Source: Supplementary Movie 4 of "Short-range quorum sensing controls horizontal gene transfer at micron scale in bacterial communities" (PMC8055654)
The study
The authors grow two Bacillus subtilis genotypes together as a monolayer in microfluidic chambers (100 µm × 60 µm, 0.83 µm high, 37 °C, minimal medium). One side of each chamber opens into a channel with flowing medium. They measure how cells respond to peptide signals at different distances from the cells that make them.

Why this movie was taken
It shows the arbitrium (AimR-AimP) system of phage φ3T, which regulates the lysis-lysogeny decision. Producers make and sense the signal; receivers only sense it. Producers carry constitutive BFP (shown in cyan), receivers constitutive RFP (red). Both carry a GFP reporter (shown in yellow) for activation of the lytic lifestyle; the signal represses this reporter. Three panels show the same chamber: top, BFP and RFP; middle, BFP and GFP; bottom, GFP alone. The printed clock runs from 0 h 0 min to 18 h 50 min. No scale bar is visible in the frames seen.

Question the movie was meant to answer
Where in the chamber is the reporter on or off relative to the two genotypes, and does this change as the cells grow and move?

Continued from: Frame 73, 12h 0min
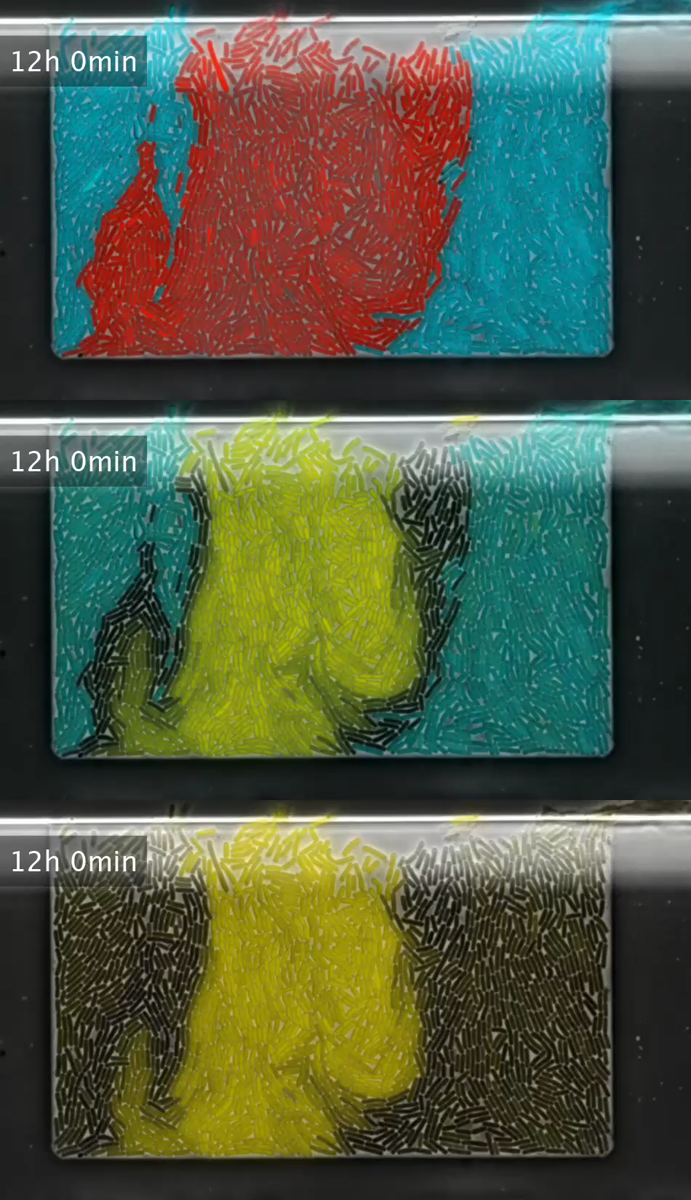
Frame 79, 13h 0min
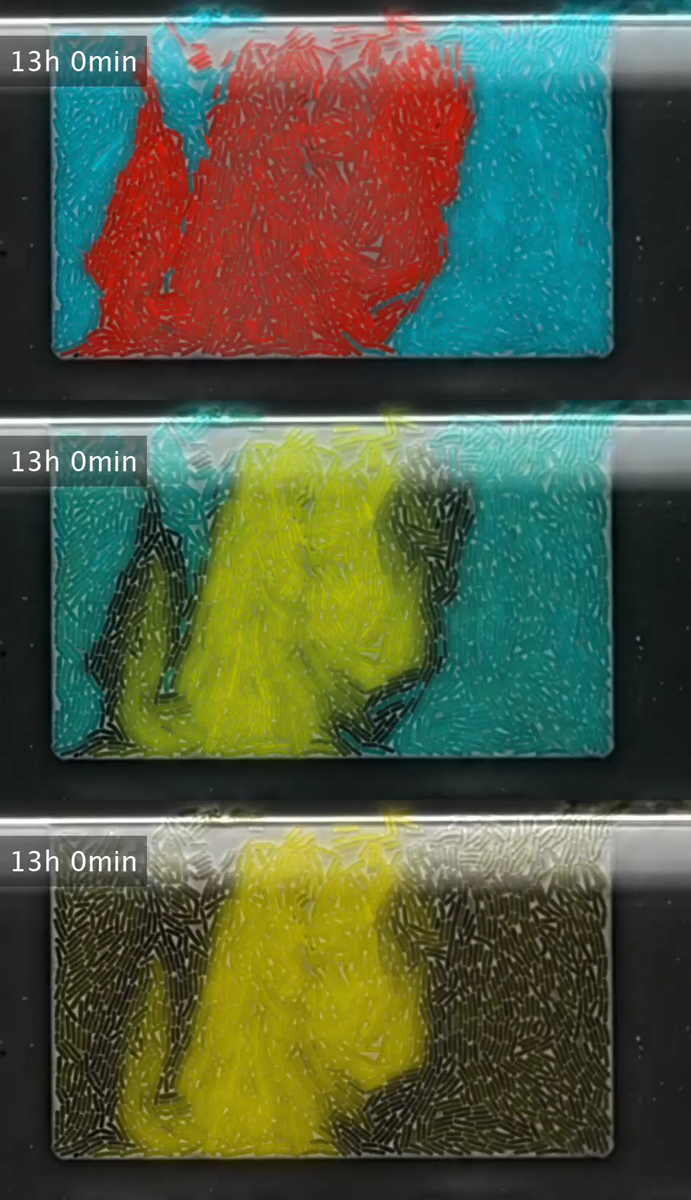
Growth draws the left receiver lobe into a finger nearly spanning the chamber, and intermediate GFP travels with it. Both the tip and this core advance about 13–15 µm channelward, yet the core dims toward the tip between dark flanks only a few cells wide. That suits cells leaving the bright block, receiving AimP from both sides and diluting their GFP as they divide, though a partial AimP dose in so thin a strip could look the same.

Producers in the cleft beside the finger thin to a narrow file but gain about 6–7 µm near the mouth. Receivers flanking this file remain dark, so few producers may suffice locally, or GFP has yet to recover.

Deep on the right, producers advance about 4 µm into the dark receivers just channelward of the back corner, and the GFP-bright edge retreats up to about 5 µm behind them. The band shifts with its border rather than deepening. In the pocket nearer the mouth, the dark core shrinks while a zone of intermediate GFP spreads along its inner side, about three times the area of an hour earlier. Some once-dark receivers may be rebuilding GFP there beyond AimP's reach. The bright edge also slips back slightly, though, so mixing or dimming of bright cells contributes. The folded seam is drawn channelward and fades further, supporting GFP recovery without excluding mixing.

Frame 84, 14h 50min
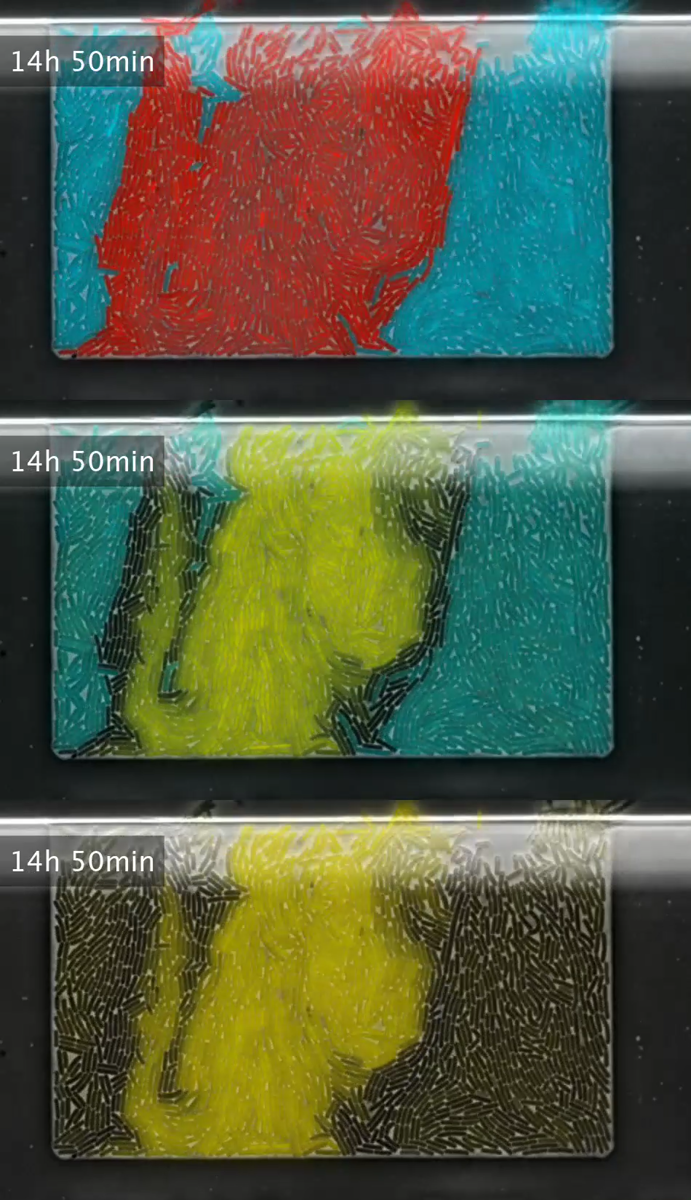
Growth is now washing producers out of the left cleft, leaving a test of whether repression outlasts its nearby source. The producer file breaks into short remnants, and receivers of the finger and main block meet along most of its length. The receivers on this seam stay dark, although the seam narrows to a few cells. They may still receive AimP from the remnants or the mouth, or have cleared AimP but not yet rebuilt GFP.

The finger itself reaches the channel and broadens into a strip. Its intermediate-GFP core advances another 10–13 µm, still dimmest toward the tip, so cells probably carry GFP outward while it is diluted. Producers at the mouth press a wedge almost against bright receivers, with about one dark cell between, suggesting fast transit or peptide loss to flow.

On the right, the pocket's inner side grades through dim GFP, possibly recovery or mixing, while only two or three dark cells line the border deeper in. With the clock error, this interval is about 50 min.

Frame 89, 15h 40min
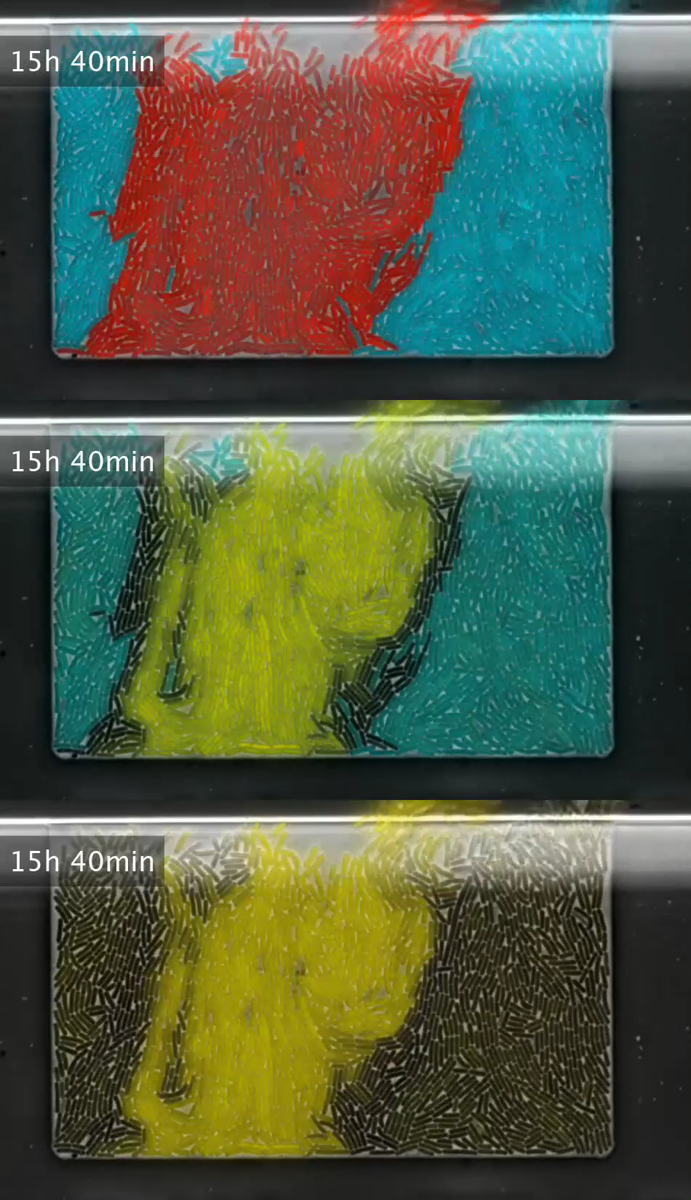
Growth is closing the seam between the left finger and the main receiver block, and repression fades where producers are gone. Over this 50 min the last of the producer file retreats to a small island at the mouth. About 15 µm of the seam behind it changes from a dark strip to a thin, intermediate-GFP line. Many dark receivers slide channelward and gather beneath the island, so removal explains much of this. The dim cells left behind may be rebuilding GFP now that they import less AimP, or may be mixing with bright neighbours.

Deeper in the seam, two or three trapped producers keep a dark margin only one or two receivers wide, with GFP-bright cells just beyond. So few sources apparently act very locally, though the margin could also be older dark cells.

On the right, the bright lobe moves toward the channel and squeezes the pocket below the mouth from about 15 to 7 µm, halving its dim inner zone and also removing dark receivers. Cell replacement accounts for much of this, although receivers regaining GFP could contribute. Dark cells persist along the producer border throughout. The grey specks inside the bright block lack RFP too, so they are gaps or dead cells rather than repressed receivers.

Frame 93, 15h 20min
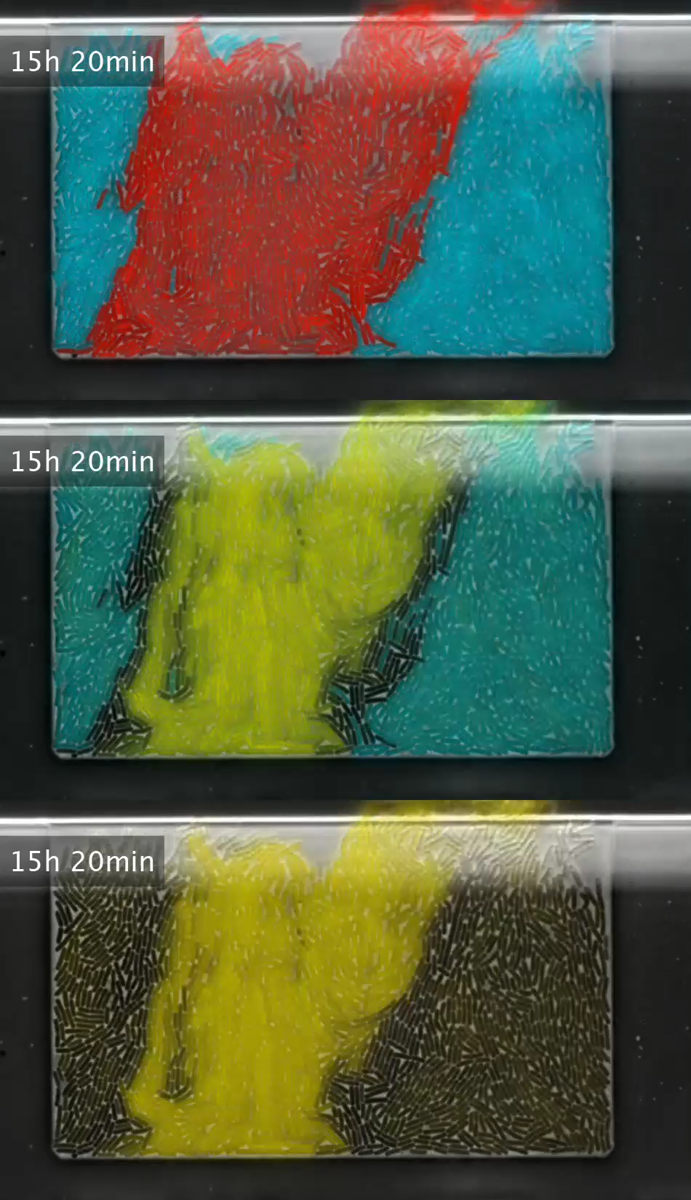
Outflow completes the mouth end of the left seam's closure. The producer island is pushed to the chamber's edge and shrinks, while the dark receivers beneath it wash out ahead of GFP-bright ones, which now nearly touch it. This is mostly cell replacement, so it is no evidence of switching. Bright cells beside these few producers have probably just arrived from the block, and flow may carry off what little AimP the island makes.

Deeper in the seam, one or two trapped producers still hold a dark margin of only a receiver or two, roughly 20 µm long. That persistence through 40 min of growth favours continued local AimP over a mere relic, though slow movement near the back could also preserve old dark cells.

On the right, bright receivers sweep channelward and thin the mouth pocket to about 5 µm, leaving intermediate-GFP cells behind the lobe. The deeper dark pocket, interleaved with producers, barely changes. This frame is slightly defocused, so fine GFP gradations are uncertain.

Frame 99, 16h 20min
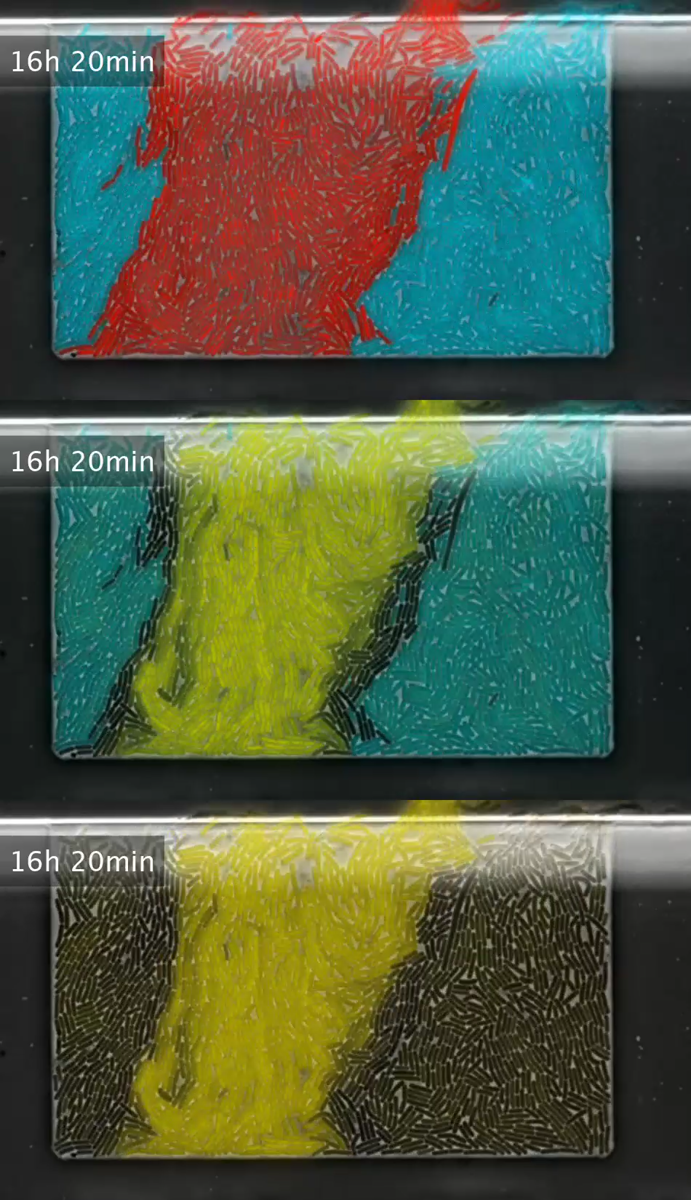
Growth removes local AimP sources on both flanks, and the dark zones they bordered shrink. On the left, the producers trapped in the deep seam are no longer seen, and its dark margin collapses from roughly 20 µm to a small hook at the back end, with dim receivers channelward of it. This looks like recovery of AimR activity as AimP falls, but cells also slide toward the mouth here, so mixing contributes. The hook stays dark without an obvious producer nearby, so delayed GFP recovery now explains it at least as well as the continued signalling I favoured earlier.

On the right, the producer files inside the deep pocket move channelward and largely leave it. The remaining dark receivers align into a smoother band, thinning from about 11 to 8 µm, behind a dim rim. At the mouth, bright receivers come within a cell or two of producers, while the island at the left is almost washed out.

Along the uninterrupted outer borders the receivers stay dark. With the clock's hour error, this interval is 60 min.

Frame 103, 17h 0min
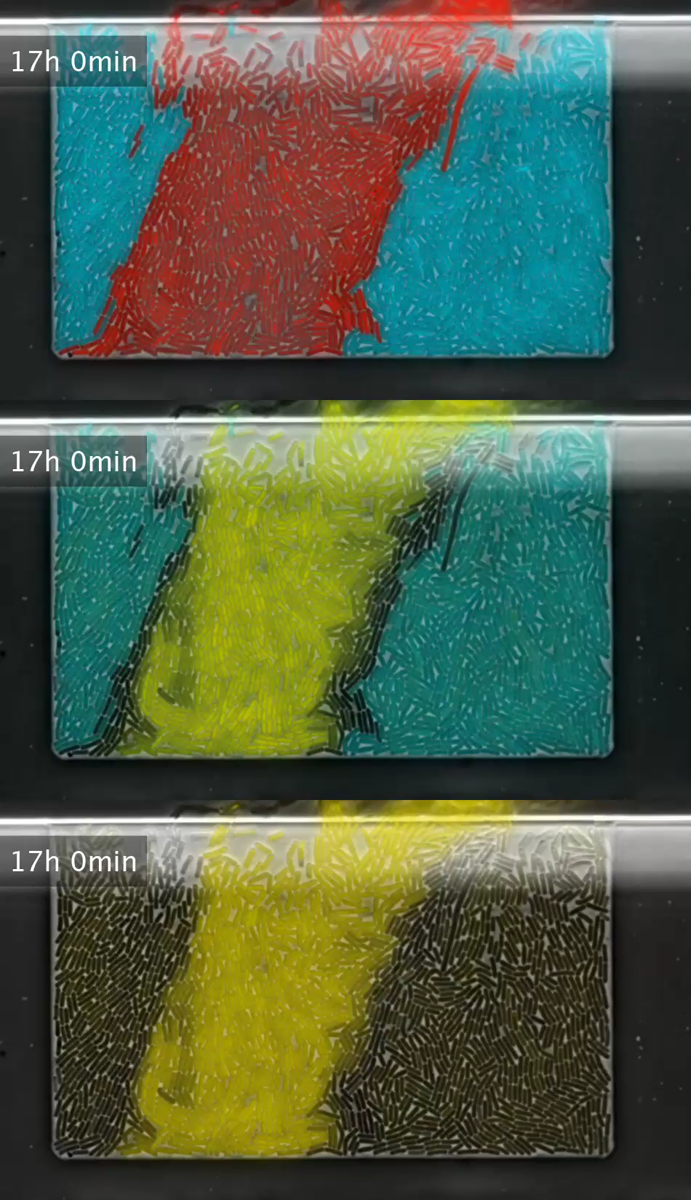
Growth and outflow straighten the receiver block into a slanted strip, edged by an almost continuous repressed layer on both flanks. On the left, producers advance about 6–7 µm near the mouth and the dark receivers piled there wash out. The GFP-bright edge gives way by only about 3 µm, so the dark layer thins from about 6 to 2–3 µm. On the right, dark receivers slide channelward along the border and thin deeper in from about 8 to 5 µm. They reach the mouth, where bright receivers had been within a cell or two of producers; there the bright edge shifts inward 3–5 µm and the layer becomes about 8–9 µm deep. Cell transport, rather than fresh switching, probably restored this edge.

The hook at the left back end barely moves yet fades from dark to dim, with no producer visible nearby. That favours slow GFP recovery as AimR escapes AimP, although local mixing remains possible.

A very long receiver lodged among producers hardly shifts and stays dark, as expected with AimP sources around it. Even at this late stage, repression has not spread into the block.

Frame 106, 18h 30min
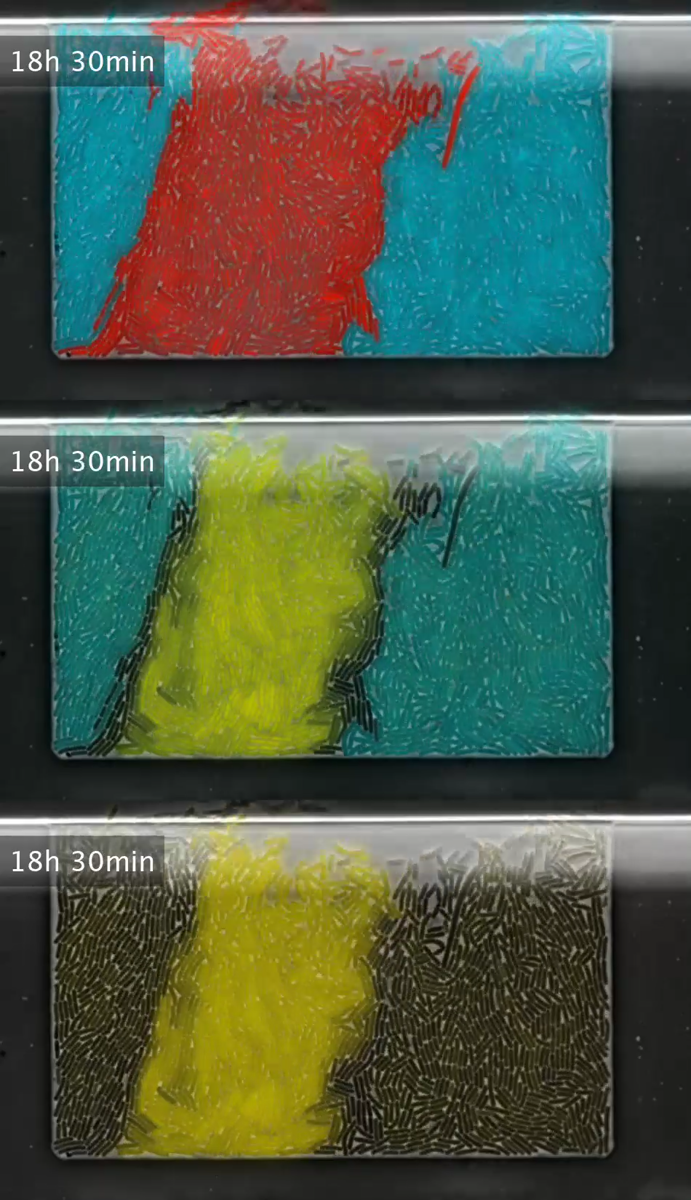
Outflow now trims the receiver block at the mouth. The GFP-bright receivers overhanging the channel on the right are swept away within about 20 min, leaving a ragged front whose bright edge lies roughly 5–10 µm further into the block. Dark receivers loosen there, with gaps opening between them. GFP thus disappears by cell loss, not by AimP reaching further.

Below the mouth on the right, producers advance, by about 3 µm deeper in and up to 6 µm nearer the opening. A GFP-bright lobe hardly moves as they press in, so only one or two dark receivers now separate it from them, while a thicker dark pocket remains behind it. The intervening dark cells were probably carried or squeezed away, and the bright ones have been this close to AimP too briefly to dilute their GFP. On the left, the dark layer stays thin and continuous, and the stray dark receivers among producers move toward the mouth.

The hook shrinks to a faint streak, which would fit continued GFP recovery, but RFP brightens too, so small GFP gains are uncertain. The long receiver among producers remains dark and almost stationary.

With the clock's hour error, this interval is 30 min.

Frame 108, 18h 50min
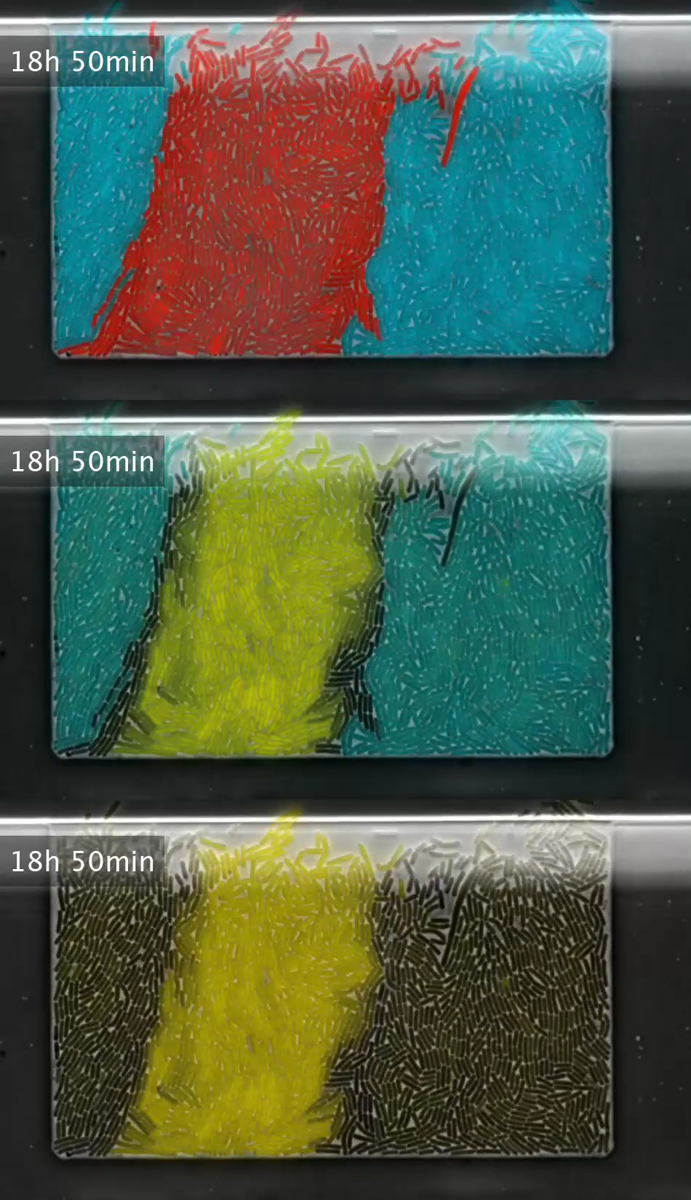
Growth and outflow again shift the flanks without extending AimP's reach. On the left near the mouth, receivers gain about 4 µm from producers. The dark layer broadens to several cells while the GFP-bright edge hardly moves, so this is mainly repressed receivers arriving or piling up, with little sign of new repression. On the right, producers push channelward and turn the slanted border upright. Dark receivers there thin to two or three cells, and the bright edge at the mouth shifts inward about 4 µm as cells wash out.

The bright lobe on the right slides about 4 µm channelward, still one or two dark cells from producers. It stays bright, so 20 min is too short to reveal whether its cells respond. The pocket behind it, the faint hook and the long dark receiver persist.

At the movie's end (probably about 17 h 50 min, allowing for the clock error), GFP still marks the receiver interior and repression hugs the producers. The position follows the border; the few-cell range largely holds, fitting local peptide signalling.

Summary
Producers secrete AimP. Receivers import it, and from other work it binds AimR and stops AimR activating the lytic programme (PMC6458997). At 0h 0min the receiver block already expresses GFP, while producers and the receivers lining them are dark, in a band roughly 5 µm wide. Growth pushes cells toward the channel, continually remaking the border, and the dark layer follows it. By 7h 10min receivers and producers interdigitate near the back wall. On the right, dark receivers collect in a pocket that is about 14 µm deep by 10h 50min, stays deep near the mouth, gains an intermediate-GFP inner zone by 13h 0min, and is squeezed to about 5 µm by 15h 20min. On the left, a receiver finger with an intermediate-GFP core and dark flanks (12h 0min) extends to the mouth. Its seam with the block closes as producers wash out, and the dark zone there shrinks to a faint hook (14h 50min to 17h 0min). By 18h 50min a GFP-positive block remains between thin dark layers. Frames are 10 min apart and the printed hour is one too high whenever the minutes read 30 to 50, so true elapsed time is 17 h 50 min.

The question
The movie clearly shows where the reporter is on or off. GFP is on in the receiver interior and off in producers and in most receivers within a few cells of them, reaching half its full level about 4 µm from the nearest producer (0h 0min, 7h 10min) and still within about 5 µm at 18h 50min. The pattern changes with the border, but repression never spreads through the block, which fits short-range AimP signalling. The study's other movies support uptake as the reason: the absorbed RapI-PhrI signal also acts over a few cells, whereas response to the non-absorbed ComQXP signal falls to half only about 40 µm or more from producers. Those systems differ in other ways, so this is not proof. The movie only partly shows how cells change state. The dark zone shrinks where producers are lost (14h 50min to 17h 0min), but cell displacement, washout and slow GFP turnover could mimic switching. Without lineage tracks or peptide measurements, response time and exact range remain unresolved.

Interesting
1. Some receivers stay dark after nearby producers disappear, notably the left hook at 16h 20min, which later fades. The intermediate-GFP finger core at 12h 0min may be the reverse lag, with GFP diluting. This suggests cells report past neighbours, with moderate confidence. Lineage tracking with a destabilised GFP, or switching synthetic AimP on and off, would test it.

2. Repressed depth varies from one or two cells beside bright bulges to about 14 µm in the right pocket, which stays deep after most of its internal producers leave (11h 50min, 12h 0min). The variation is clear, the cause uncertain: crowding, delayed GFP recovery, flow, or recently arrived cells. Mapping GFP against producer distance and residence time, at several flow rates and with altered Opp uptake, would separate these.

3. Unusually long receivers stand out. One at the mouth (11h 50min, 12h 0min) is not GFP-negative: its GFP is about a quarter below its bright neighbours' and its RFP about double. It first appeared against the dark margin, so a repressed past could explain it. Another, dark among producers (18h 50min), began in the border layer and was left behind as producers moved in, so AimP explains it well. An early long cell inside the block was also slightly dim, about 15 µm from producers (1h 10min), where AimP explains it poorly. Such cells may be stressed or divide abnormally; confidence is low. Tracking their origin, an SOS reporter and a constitutive control reporter would help.

